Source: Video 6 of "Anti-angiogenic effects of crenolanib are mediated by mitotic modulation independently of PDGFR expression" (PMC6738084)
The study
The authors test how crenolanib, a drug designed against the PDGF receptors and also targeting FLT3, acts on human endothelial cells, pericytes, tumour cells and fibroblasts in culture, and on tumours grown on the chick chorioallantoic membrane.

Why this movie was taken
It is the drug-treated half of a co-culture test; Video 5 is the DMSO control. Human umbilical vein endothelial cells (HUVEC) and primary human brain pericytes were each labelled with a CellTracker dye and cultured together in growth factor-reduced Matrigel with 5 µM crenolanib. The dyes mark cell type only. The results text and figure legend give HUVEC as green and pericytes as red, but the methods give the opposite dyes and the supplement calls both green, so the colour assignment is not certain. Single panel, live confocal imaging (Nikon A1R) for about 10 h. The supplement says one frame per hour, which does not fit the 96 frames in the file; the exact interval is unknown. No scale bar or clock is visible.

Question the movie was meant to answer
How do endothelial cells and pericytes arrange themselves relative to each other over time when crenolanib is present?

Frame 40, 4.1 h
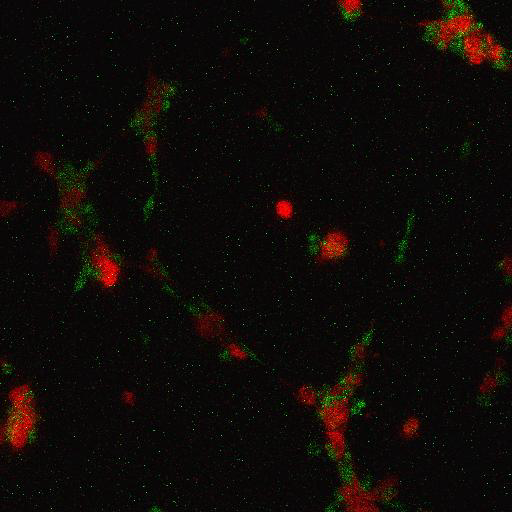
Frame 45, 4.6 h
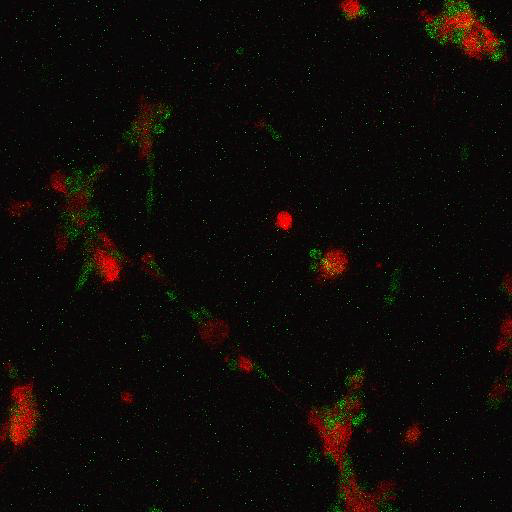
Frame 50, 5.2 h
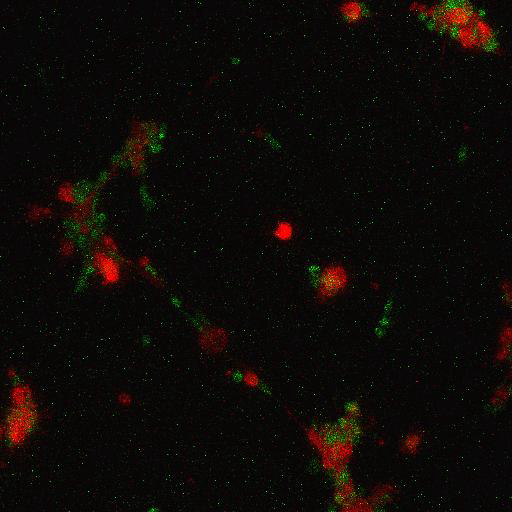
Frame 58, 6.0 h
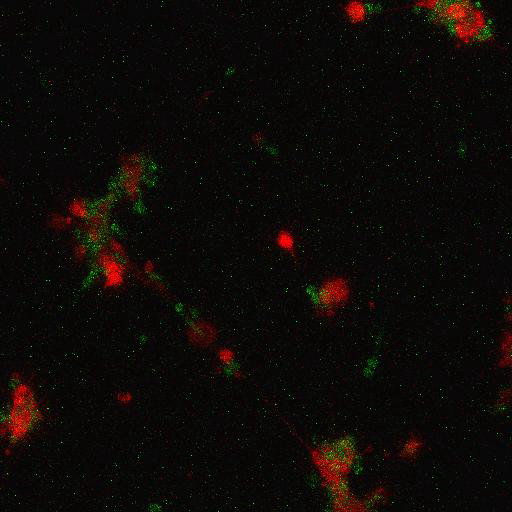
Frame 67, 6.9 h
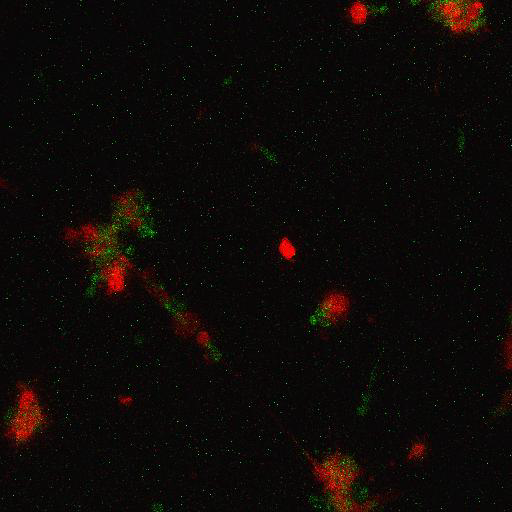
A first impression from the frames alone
During the recoil the large tip cell jumps back past a small cell that barely moves, reversing their order. Seen: up to about 5.7 h a small cell sits on the cluster-facing side of the large tip cell. By 6.0 h the large cell has jumped toward the column while small-cell signal in nearly the same place now lies on its outer side. The small cell shifts only about as much as the large round cell further back. Note 14 mentions the overtaking but draws nothing from it. Inference: the load through the thread was carried mainly by the large cell, while the small cell was held by matrix or weakly coupled to its partner. If large cells are pericytes, mixed association here would not mean firm heterotypic adhesion. Two different small cells, one fading and one coming into focus, could mimic the swap.

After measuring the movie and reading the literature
A retreating cell slides past its smaller neighbour
As a thin thread between cell groups gave way, one larger cell moved back past a small cell beside it, but a second small cell on its other side moved back just as far, so this single event does not show that one cell type carries the load or that the two types stick poorly.

One event in one movie: as a mixed column loses the thin thread to its neighbouring cluster, the red cell at its tip moves back past one of the two small green cells beside it. It cannot be tested here whether this is recoil or active retraction, since the movie is a maximum projection with no tension or depth information, and no second break was found.

The passing is real. Over frames 53-58 red retreats 31.5 px, the inner green 10.4 and the pale round cell 12.7; the order flips between frames 56 and 57, and the distances barely change with the axis chosen. There is no splice or matching drift, and the inner green is continuous through the crossing.

The first reader missed a second small green cell on the outer side, present from frame 30 or earlier. It moved back 18.9 px over frames 53-57 against 18.4 for red, and had started earlier. It shortened, but both ends moved, so it was displaced. After frame 57 the greens merge and its later track is provisional.

So of two small cells, one matched the large cell and one did not. That removes the support for a cell-type rule in this event, though a red cell dragging its outer neighbour is not excluded. The tip-side thread faded over frames 54-57, leaving a stub on the wedge. I infer that red and outer green were coupled to the thread and inner green to the column. Whether the inner cell was truly beside the load line depends on the axis (offset 26 to -4 px), so this is held at about 60%.

Red and green motion elsewhere in Video 6 shows no red bias (119 windows to 137), but in the control red was faster more often (667 to 376); that measure is unreliable in crowded clusters. On the control's intact cord red signal also seems to slide past green in two overlapping windows (by eye), so passing may need neither drug nor break.

The paper describes looser association and, separately, border retraction and reduced VE-cadherin junctions. Fig. 1e appears to show another treated field; the supplementary figures could not be displayed. Overtaking and backward movement at endothelial tips are known (PMC6594931) and can arise passively in models (PMC4654812). What remains is one two-colour example during thread loss, a minor case that says nothing firm about adhesion between the two cell types.

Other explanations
1) Red (large) cells carry the load; small cells are weakly coupled or matrix-held (about 15%). For: the visible thread is red; inner green moves about 40% as far as red to frame 57 and a third as far to frame 58. Against: 1 of 2 small cells matched red, and started first. A version in which red drags the outer green is not excluded. Movie-wide, 119 windows have red faster and 137 green faster, mean 6.69 and 6.85 px per 4 frames, so no bias in Video 6. In the control the count leans the other way, 667 red faster to 376 green, mean 7.78 and 7.42: partly for this rival as a general trait, but overlapping windows and crowded, saturated red clusters make it unreliable, and it was not validated.
2) Active retraction or migration of the tip cells: not separable from recoil; it changes the force source, not the reading above. Retreat starting before the fast step favours at least some of it.
3) Two different cells mimic the swap (about 10%): inner track is continuous through the crossing at 56-57, but identity after merging is not shown.
4) Ordinary sliding of cells along cords, unrelated to the thread (about 15%): similar-looking sliding on the intact control cord.
5) Drift, splice, focus (under 2%): checks. Passing at different depths is possible in a maximum projection and compatible with all.

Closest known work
Nearest opened: PMC6594931 (passages). Endothelial cells in growing aortic-ring sprouts overtake each other, move backward and replace the tip cell. Same: order exchange at a tip with backward movement. Differs: one cell type, no thread break. PMC4654812 (opened): simulated overtaking arises passively without signalling; endothelial cells only. PMC11219904 (opened): time-lapse of pericyte recruitment to endothelial tubes; the passages found do not report recoil. PMC10366990 (abstract only): laser-cut recoil in Drosophila. What is left as new: one two-colour instance during loss of a thread in a drug-treated culture.

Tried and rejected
First two-colour displacement search was truncated by its window and missed this event at frames 54-56. The wider one recovers the event (frames 52-53) but flags 27 clusters in Video 6 and 91 in Video 5. I looked by eye at 18 in each: in Video 6, besides the event itself, most were clusters or partial cells, some the same trio earlier or later, and none was a second clear break with passing; not used as a rate or a drug comparison. Total green signal (6,400-10,600) too noisy to prove both greens persist after merging. Lone-cell reference in a check failed. My earlier claim that the inner cell sits clearly off the load line was narrowed after a check.

